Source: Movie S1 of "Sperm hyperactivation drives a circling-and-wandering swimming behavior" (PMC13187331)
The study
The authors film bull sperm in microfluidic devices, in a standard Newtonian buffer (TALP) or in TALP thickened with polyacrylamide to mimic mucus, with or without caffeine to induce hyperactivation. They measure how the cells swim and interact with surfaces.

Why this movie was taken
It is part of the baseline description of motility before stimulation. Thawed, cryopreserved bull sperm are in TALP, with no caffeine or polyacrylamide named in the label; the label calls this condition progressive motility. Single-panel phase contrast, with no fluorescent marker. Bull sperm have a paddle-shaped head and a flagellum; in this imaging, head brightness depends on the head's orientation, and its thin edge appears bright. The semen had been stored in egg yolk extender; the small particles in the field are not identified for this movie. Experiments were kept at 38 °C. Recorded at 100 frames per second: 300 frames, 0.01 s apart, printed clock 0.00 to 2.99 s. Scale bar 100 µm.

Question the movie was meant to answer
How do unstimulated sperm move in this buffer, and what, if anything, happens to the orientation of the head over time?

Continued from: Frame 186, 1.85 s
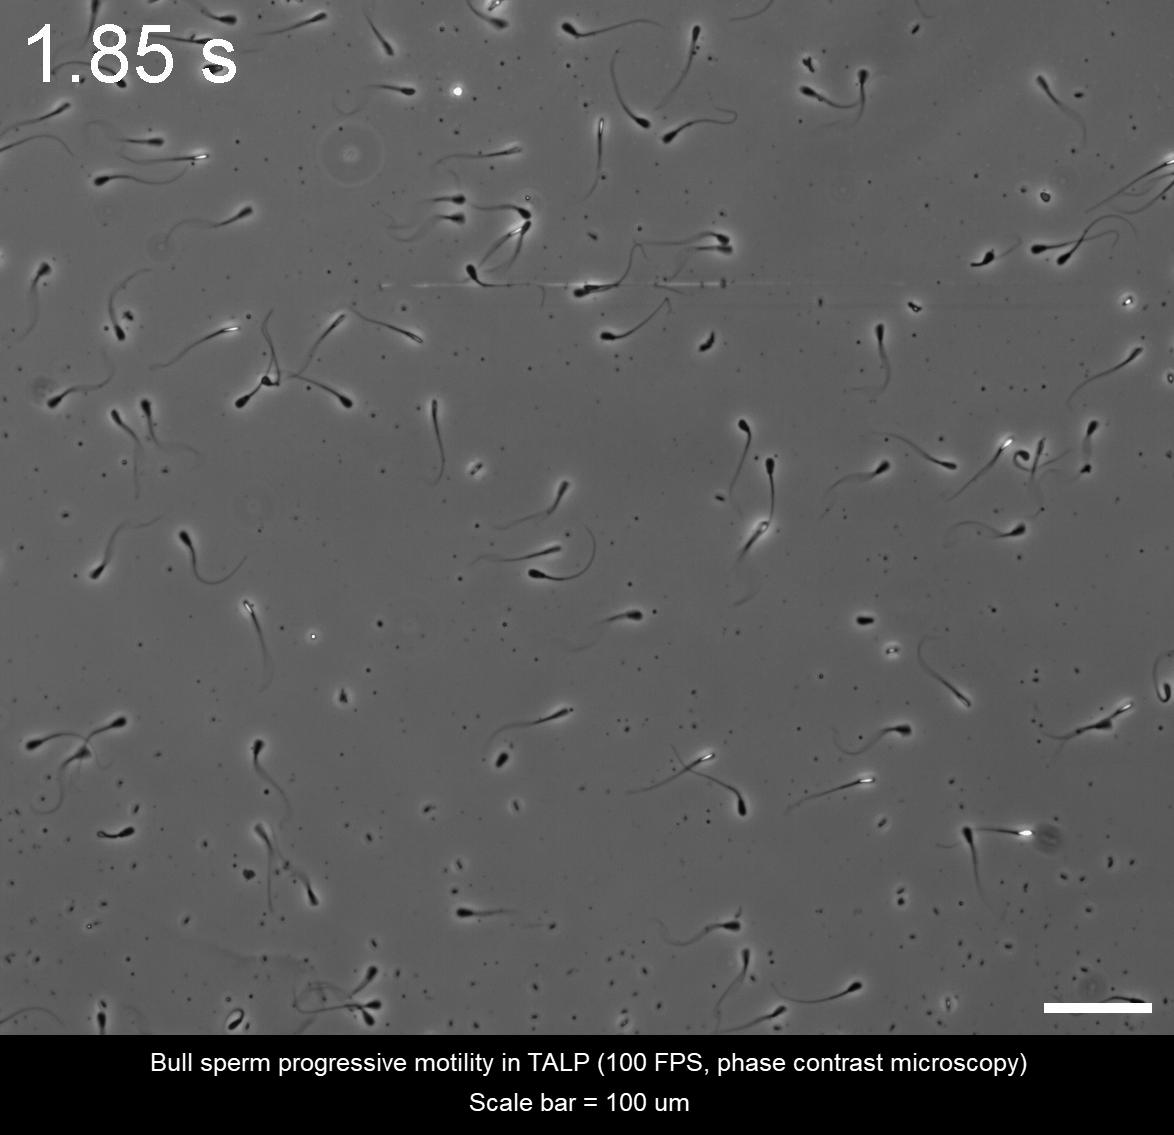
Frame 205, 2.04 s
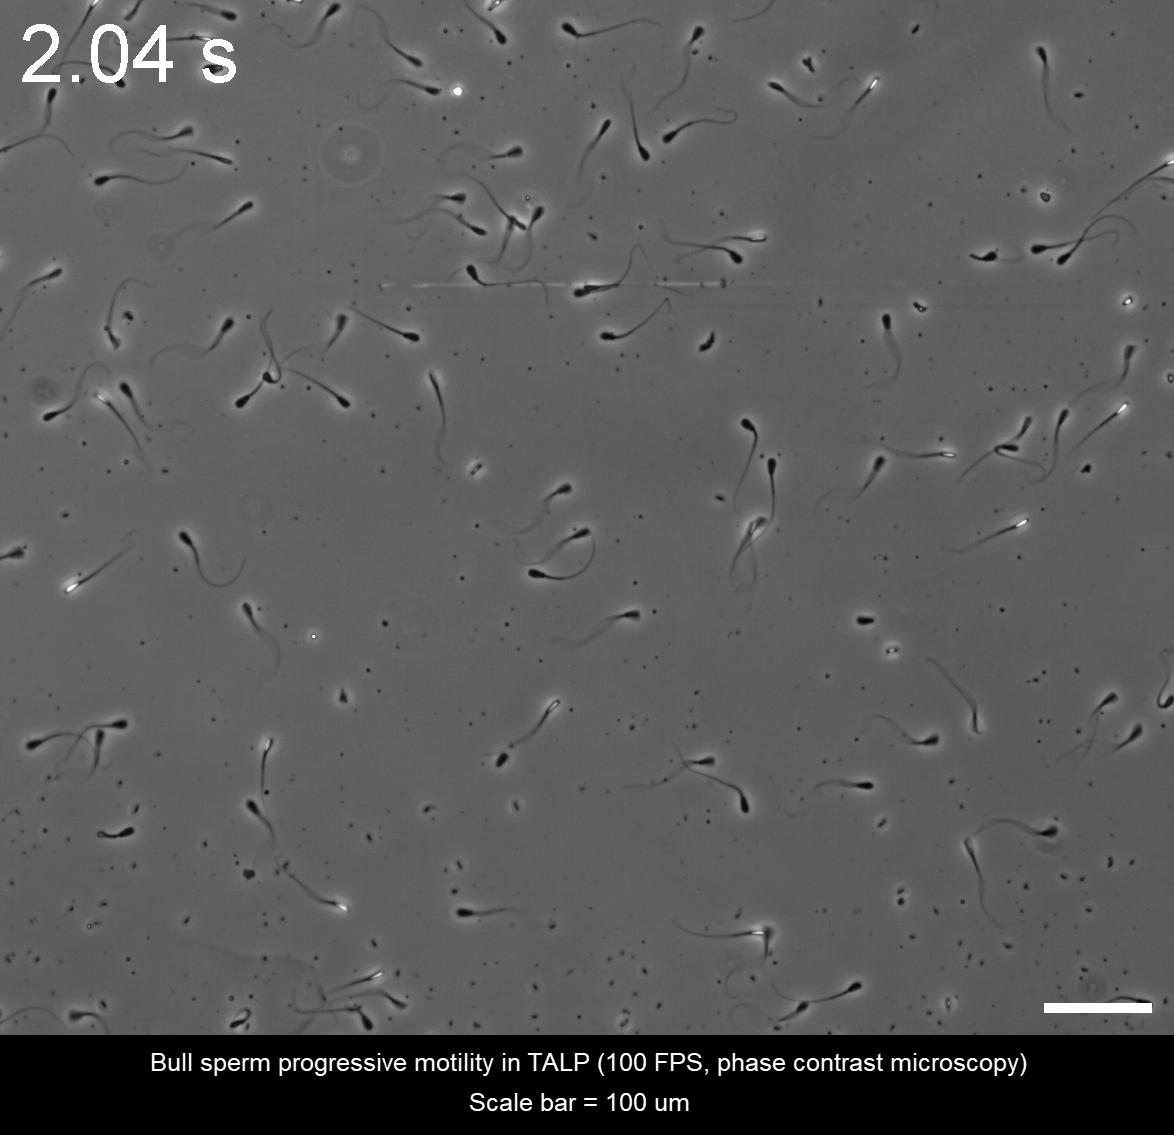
The coiled-tail sperm at right turns its head over as swimmers cross it. It is dark and looped at 1.88 s, bright at 1.91-1.94 s and dark again from 1.98 s, and it shifts about 18 µm in the direction it was already travelling, against the drift of suspended particles. It had turned over and crept forward well before any swimmer arrived, so its own residual beat is the likely cause, although the overlap makes the heads hard to assign. The swimmer that reached it gains about 20-30 µm, within the ordinary range, so contact left no clear mark on its speed.

Flow from a beating neighbour is probably too weak to roll an inactive sperm. Near the centre, two cells with fixed tails stay dark while a third, close to their tails, repeatedly goes edge-on without advancing.

Free swimmers keep the familiar cycle: one at far right gains about 35 µm (nearly 190 µm/s), edge-on at 1.98 and 2.04 s with a dark, steep head between. Another cell hardly advances, edge-on at 1.88, 1.94 and 2.04 s. The face-on swimmer at left still shows no edge, with a flashing sperm swimming close beside it. Rolling versus rocking remains unresolved for the cells that flash.

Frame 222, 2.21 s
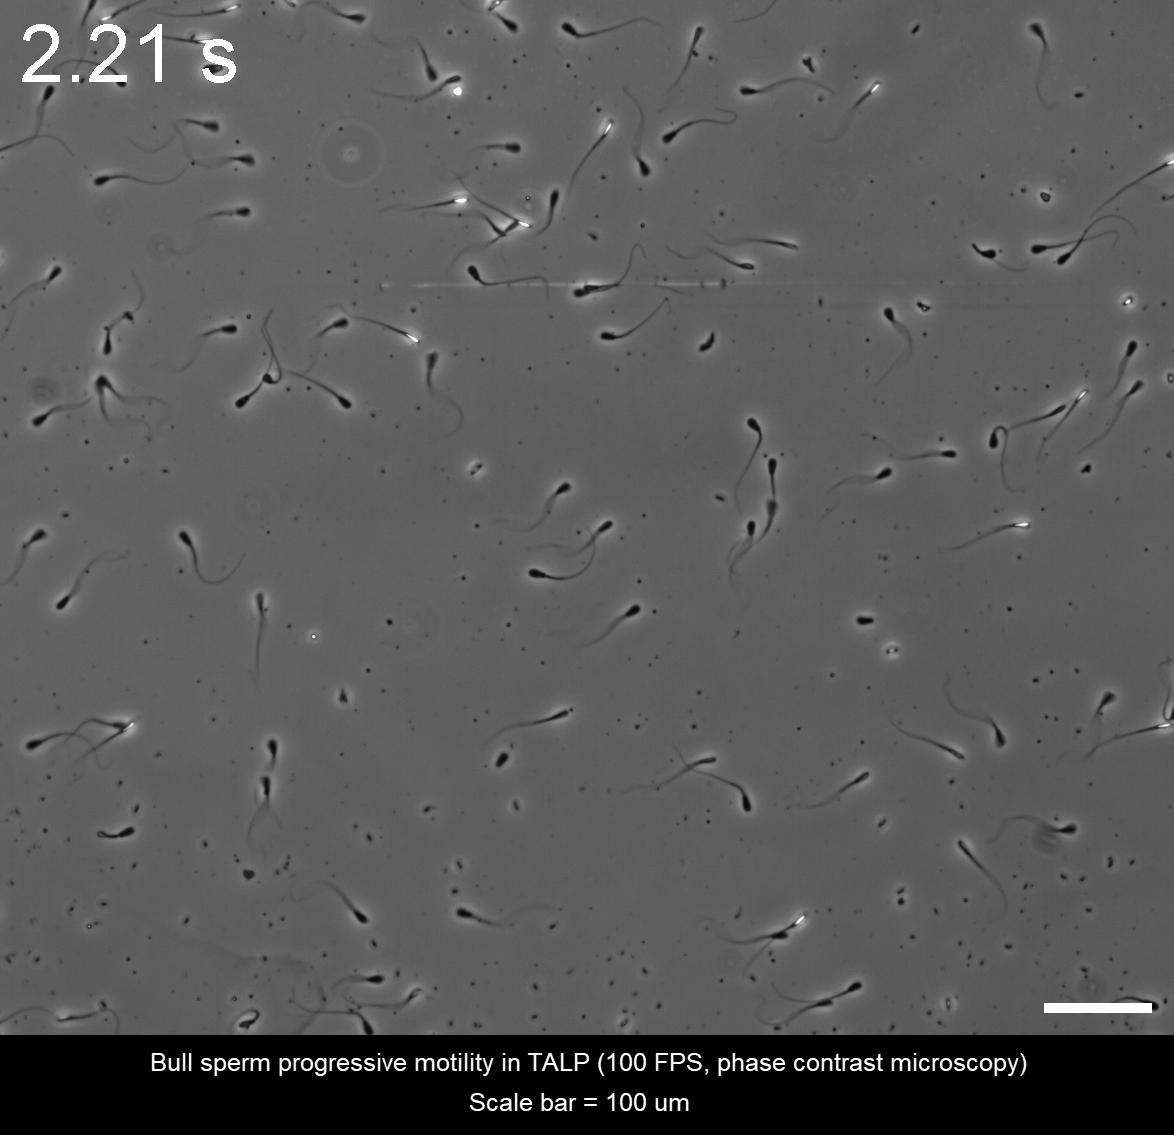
The free sperm still set their own reorientation rhythms. Above the joined cluster, two of three neighbours (probably the trio that earlier flashed together) are edge-on at 2.12 s while the third is dark, and only one is edge-on at 2.18 s, which weakens my suggestion that flow draws their beats into phase. Closer to the cluster, a cell with almost no net travel shows its edge at 2.07, 2.12 and 2.18 s, dark between. Its neighbour matches it at 2.07 and 2.18 s but is dark at 2.12 s.

At right, the swimmer that met the coiled-tail sperm clears it, its head about 30 µm farther on, so the encounter left no adhesion. The coiled cell meanwhile swings upright and creeps on about 10 µm the other way, as its own weak beat would drive it.

At lower left, one sperm gains about 30 µm (roughly 170 µm/s) behind another that hardly moves, yet both are edge-on at 2.18 s. The face-on swimmer at left begins to cross a flashing neighbour; its head stays dark wherever the two can be told apart. Rolling versus rocking stays open for the others.

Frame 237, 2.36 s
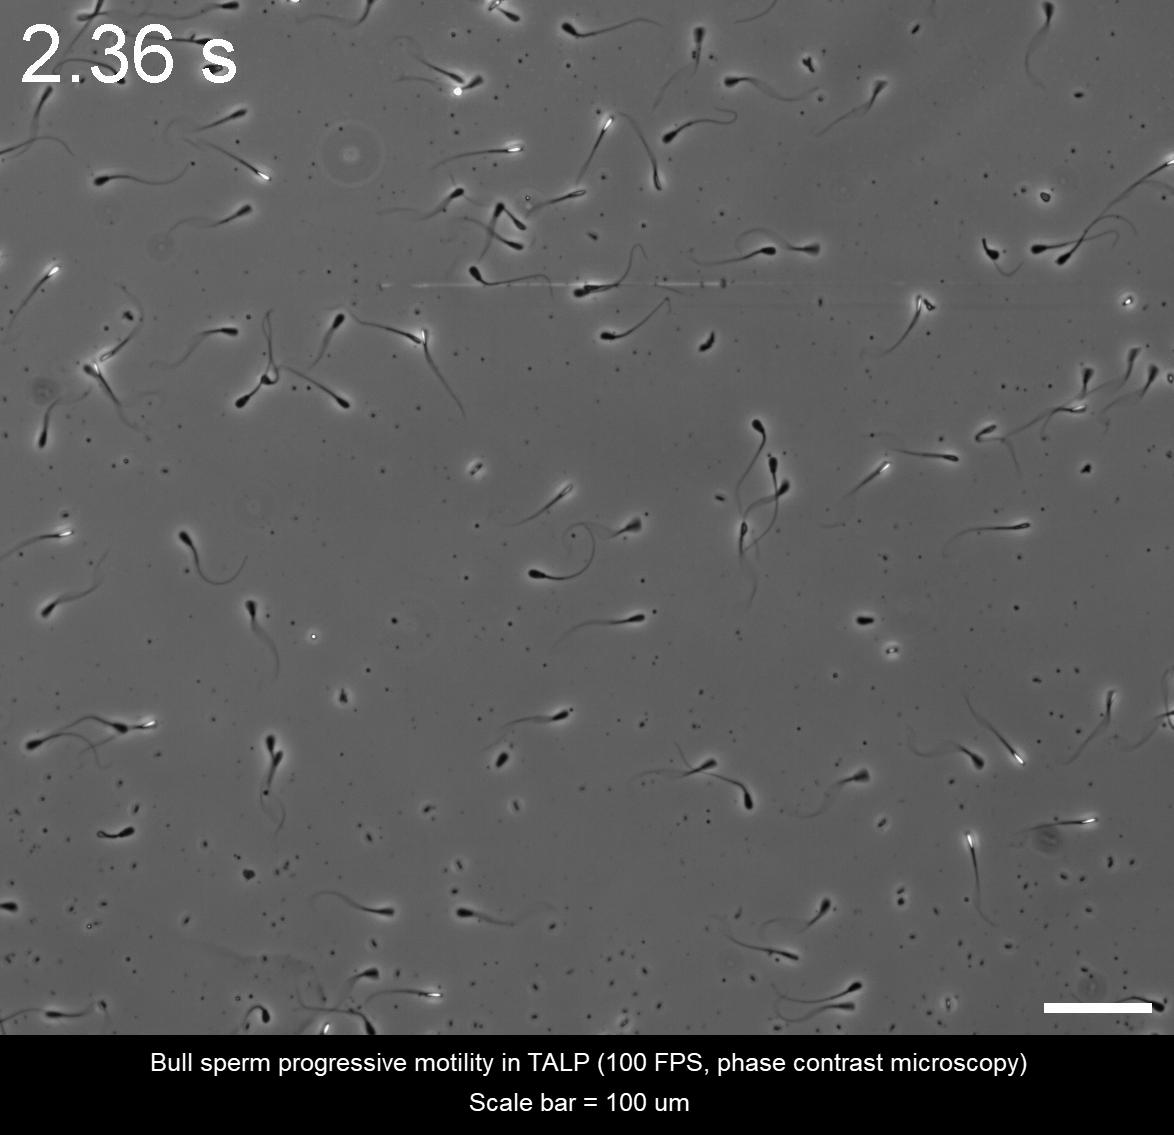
The sperm beside the joined cluster now shows its roll-swing coupling over one and a half swings. Its head lies dark and shallow at 2.21 and 2.31 s, dark and steep at 2.26 and 2.36 s, and edge-on at 2.24, 2.28 and 2.34 s between those extremes. One swing therefore takes about 100 ms and passes through edge-on twice. It gains almost no ground, so its flagellum turns the head without carrying the cell away, probably because it is held at the surface.

Progressive cells reorient too: at lower right, one gains about 26 µm (roughly 175 µm/s), edge-on at 2.24, 2.31 and 2.36 s. Another passes the still-inert C-shaped cell, gaining about 30 µm.

The coiled-tail sperm tilts back after the swimmer's head has passed and again shifts a little farther along its own course, which favours residual beating over passive pushing. At left, the face-on swimmer's head overlaps two flashing cells for much of this interval, so a brief turn there could be hidden. Rolling still cannot be separated from rocking in the cells that flash.

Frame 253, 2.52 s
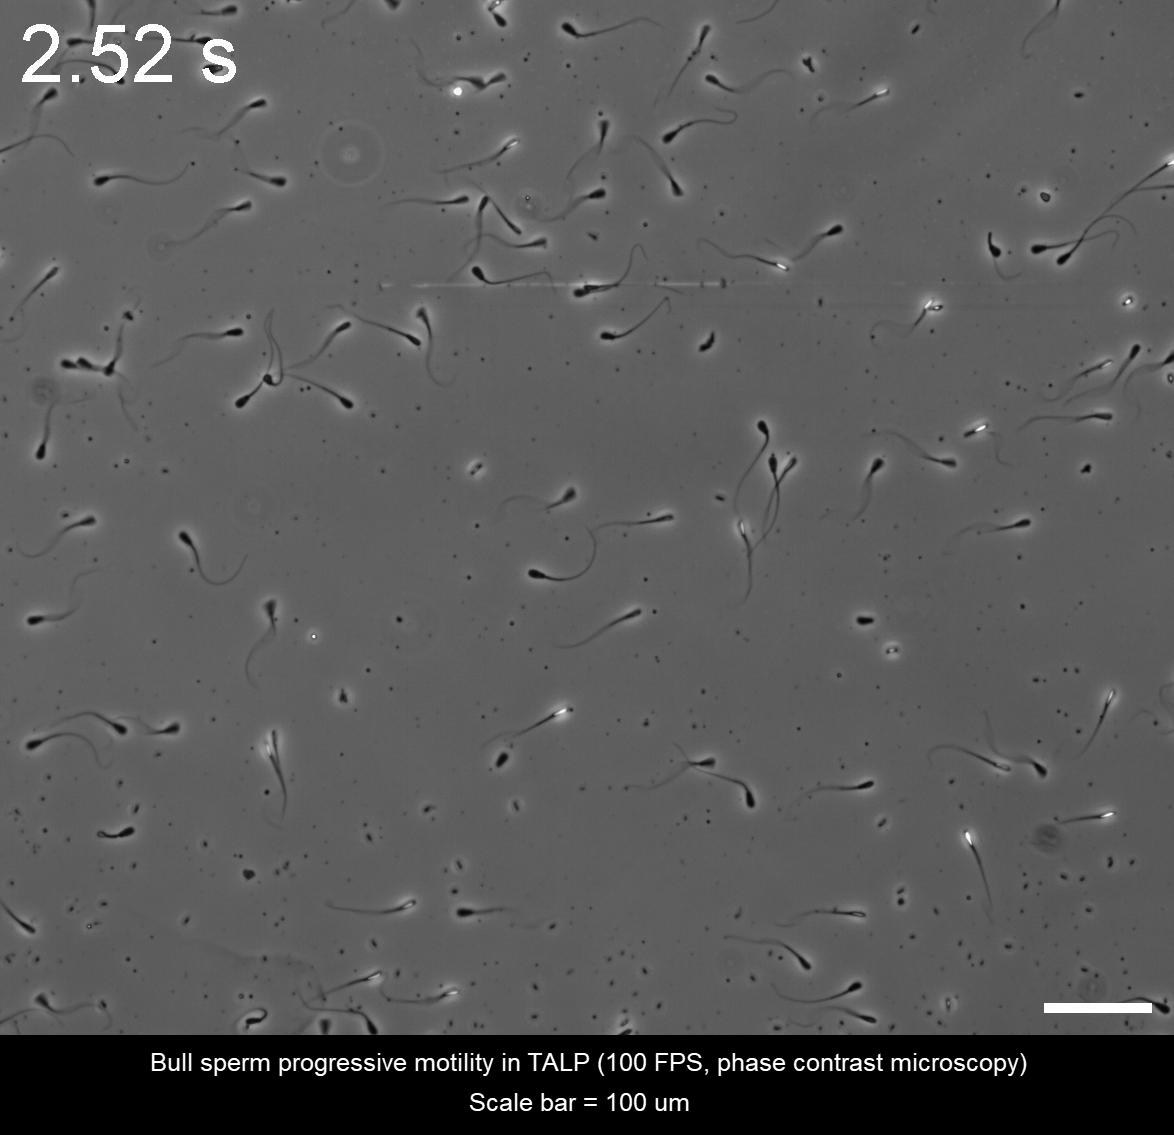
The free sperm set their own roll rhythm even when swimming side by side. Above and right of centre, two neighbours turn edge-on together at 2.39 s and dark together at 2.41 s, but only the leader shows its edge at 2.44 s and only the follower at 2.49-2.52 s. Their paths diverge as they gain about 27 and 19 µm. Flow between them evidently does not lock their beats, further weakening the idea that neighbours are drawn into phase.

The coiled-tail sperm swings upright and tilts back, and its head is bright again at 2.52 s. The swimmer it met has moved on, its tail now about 30 µm away, yet the coiled cell still advances about 13 µm in the opposite direction, so its own residual beating is likelier than pushing.

The swimmer leaving the inert C-shaped cell gains about 27 µm (roughly 170 µm/s), edge-on at 2.39 s, narrow at 2.47 s and dark between. A nearby cell flashes at 2.41 and 2.49 s with almost no travel. At left, the face-on swimmer separates from its flashing neighbours, still dark and still turning left. If it had rolled onto its other face while they overlapped, its curve should have reversed.

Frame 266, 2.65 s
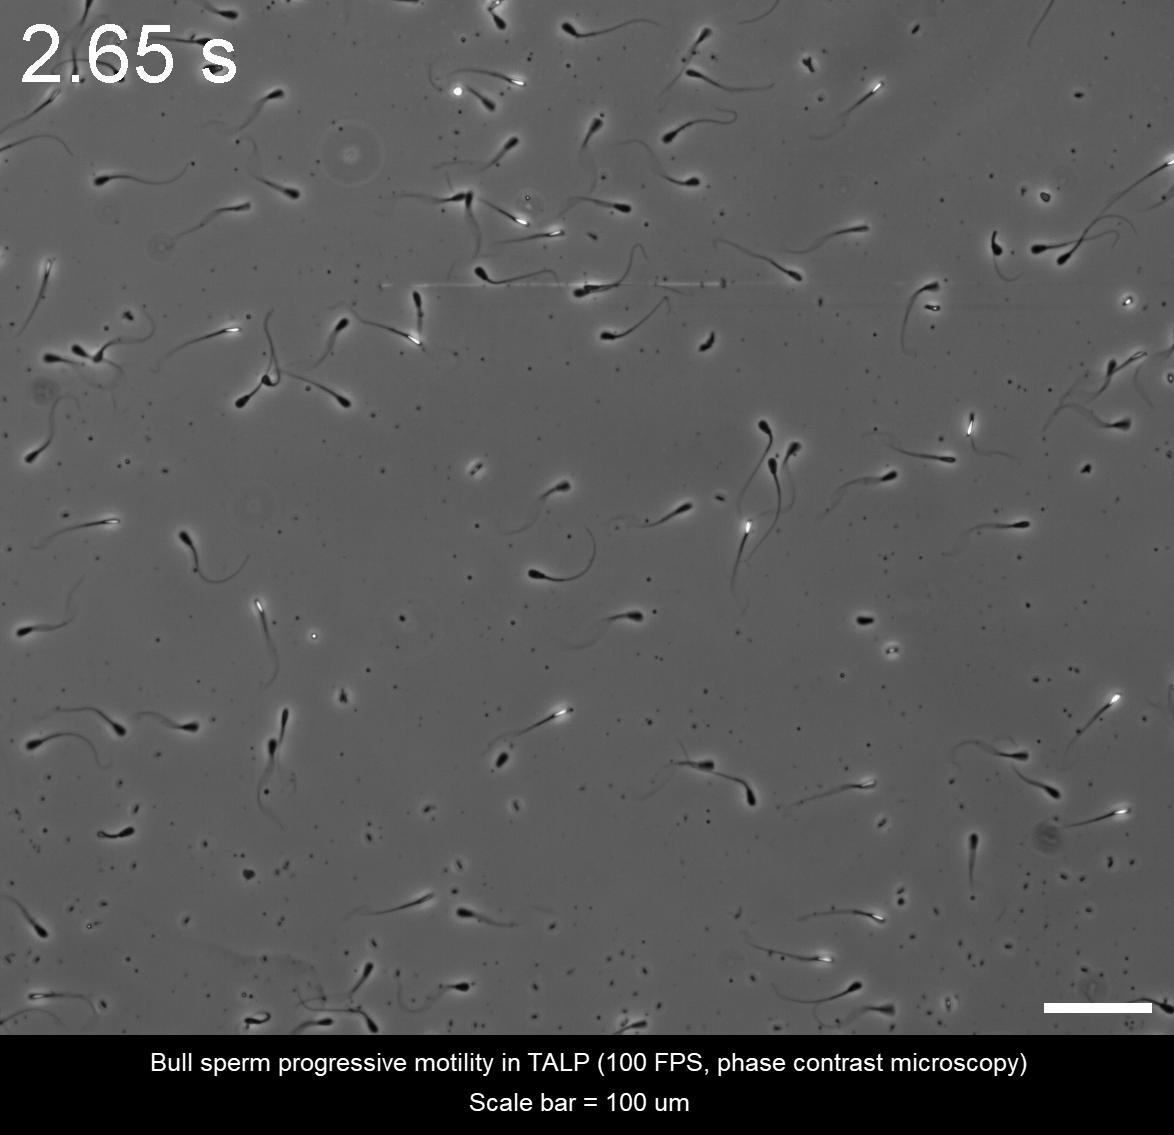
The motile sperm go on pairing head swing with edge-on turns, and neighbours can do so at the same pace but out of step. Beside the joined cluster, the upper of two nearly touching cells shows its edge at 2.54 and 2.61 s, while the lower shows its edge at 2.58 and 2.65 s. Contact or flow could hold them in alternation, but two cycles could equally be similar frequencies with a chance offset. The lower cell barely moves and the upper gains only about 15 µm.

Ordinary swimmers still travel: at left, one gains about 24 µm (roughly 185 µm/s), edge-on at 2.54 and 2.65 s and dark at the views between. The face-on swimmer, also at left and now well separated, advances at roughly 125 µm/s with its broad face in every view.

The coiled-tail sperm swings upright and is edge-on again, although the swimmer it met is now farther off. That supports residual beating, but another active cell lies about 30 µm away. The C-shaped cell remains inert, and rolling versus rocking stays open for the cells that flash.

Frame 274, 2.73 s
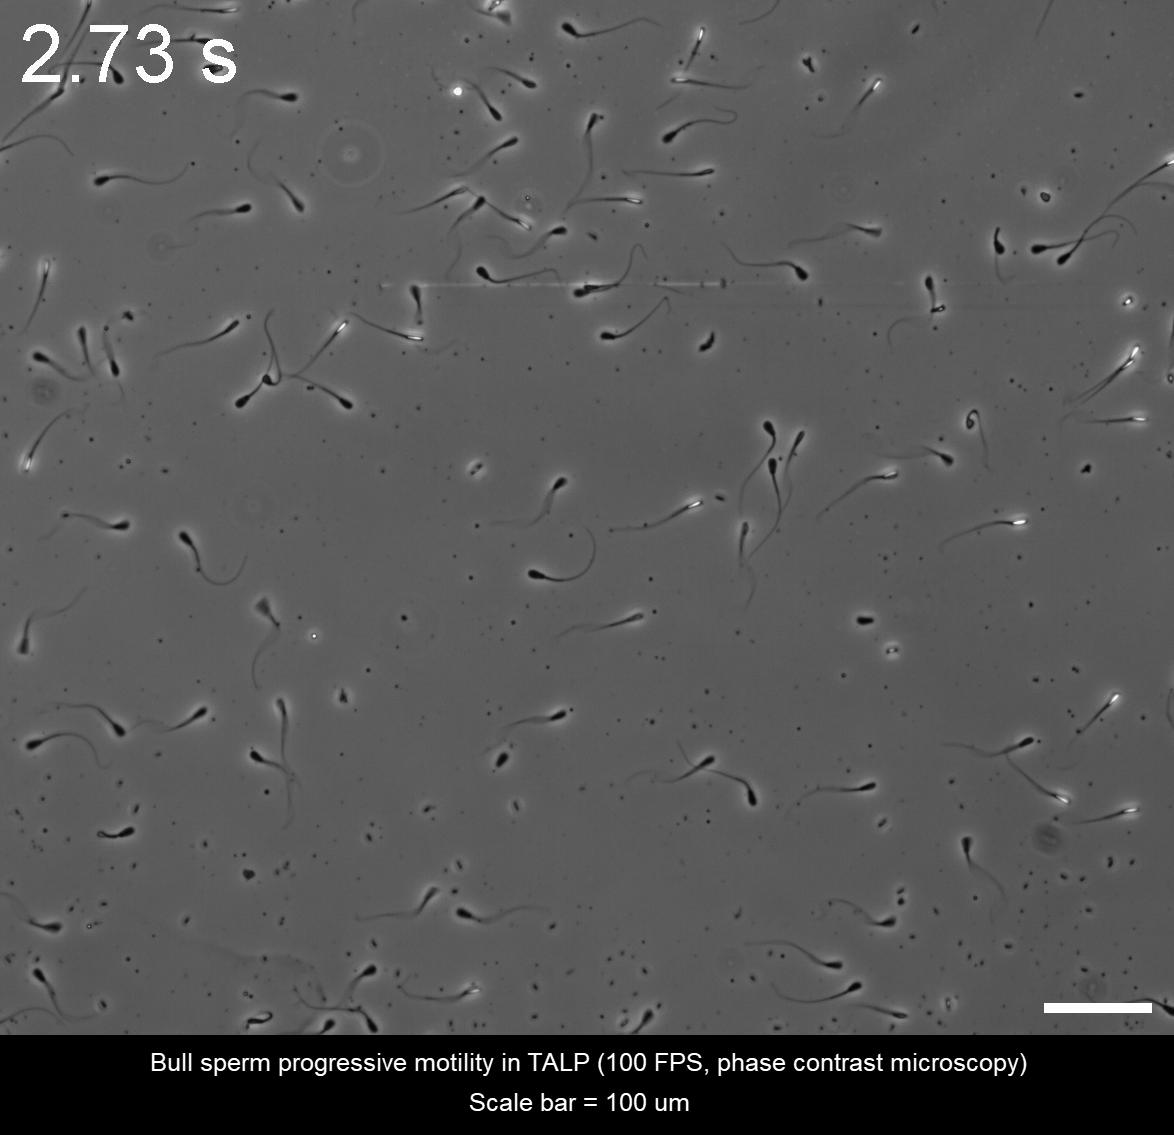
The free sperm still reorient with each swing, and one shows plainly that this does not need travel. At right, beside a small particle, its head lies dark and shallow at 2.65-2.66 s, is narrow by 2.68 s, edge-on at 2.69-2.70 s, then dark and steep at 2.72-2.73 s, with almost no net advance. The flagellum probably pivots and tilts the head together, as in the cell beside the joined cluster.

Above it, a swimmer gains about 18 µm, slender at 2.66 s, dark in between and edge-on at 2.72 s. Two neighbours are edge-on together at 2.66 s, but only one is again at 2.72 s, so their match again fails to hold.

The coiled-tail sperm returns from bright at 2.69 s to a dark loop by 2.70 s, a repeated turnover that favours residual beating, although an active cell remains close. The C-shaped cell stays inert. The face-on swimmer at left swings its head with every beat but shows no edge, the reverse case of a cell that travels without turning over. Rolling versus rocking remains open for the others.

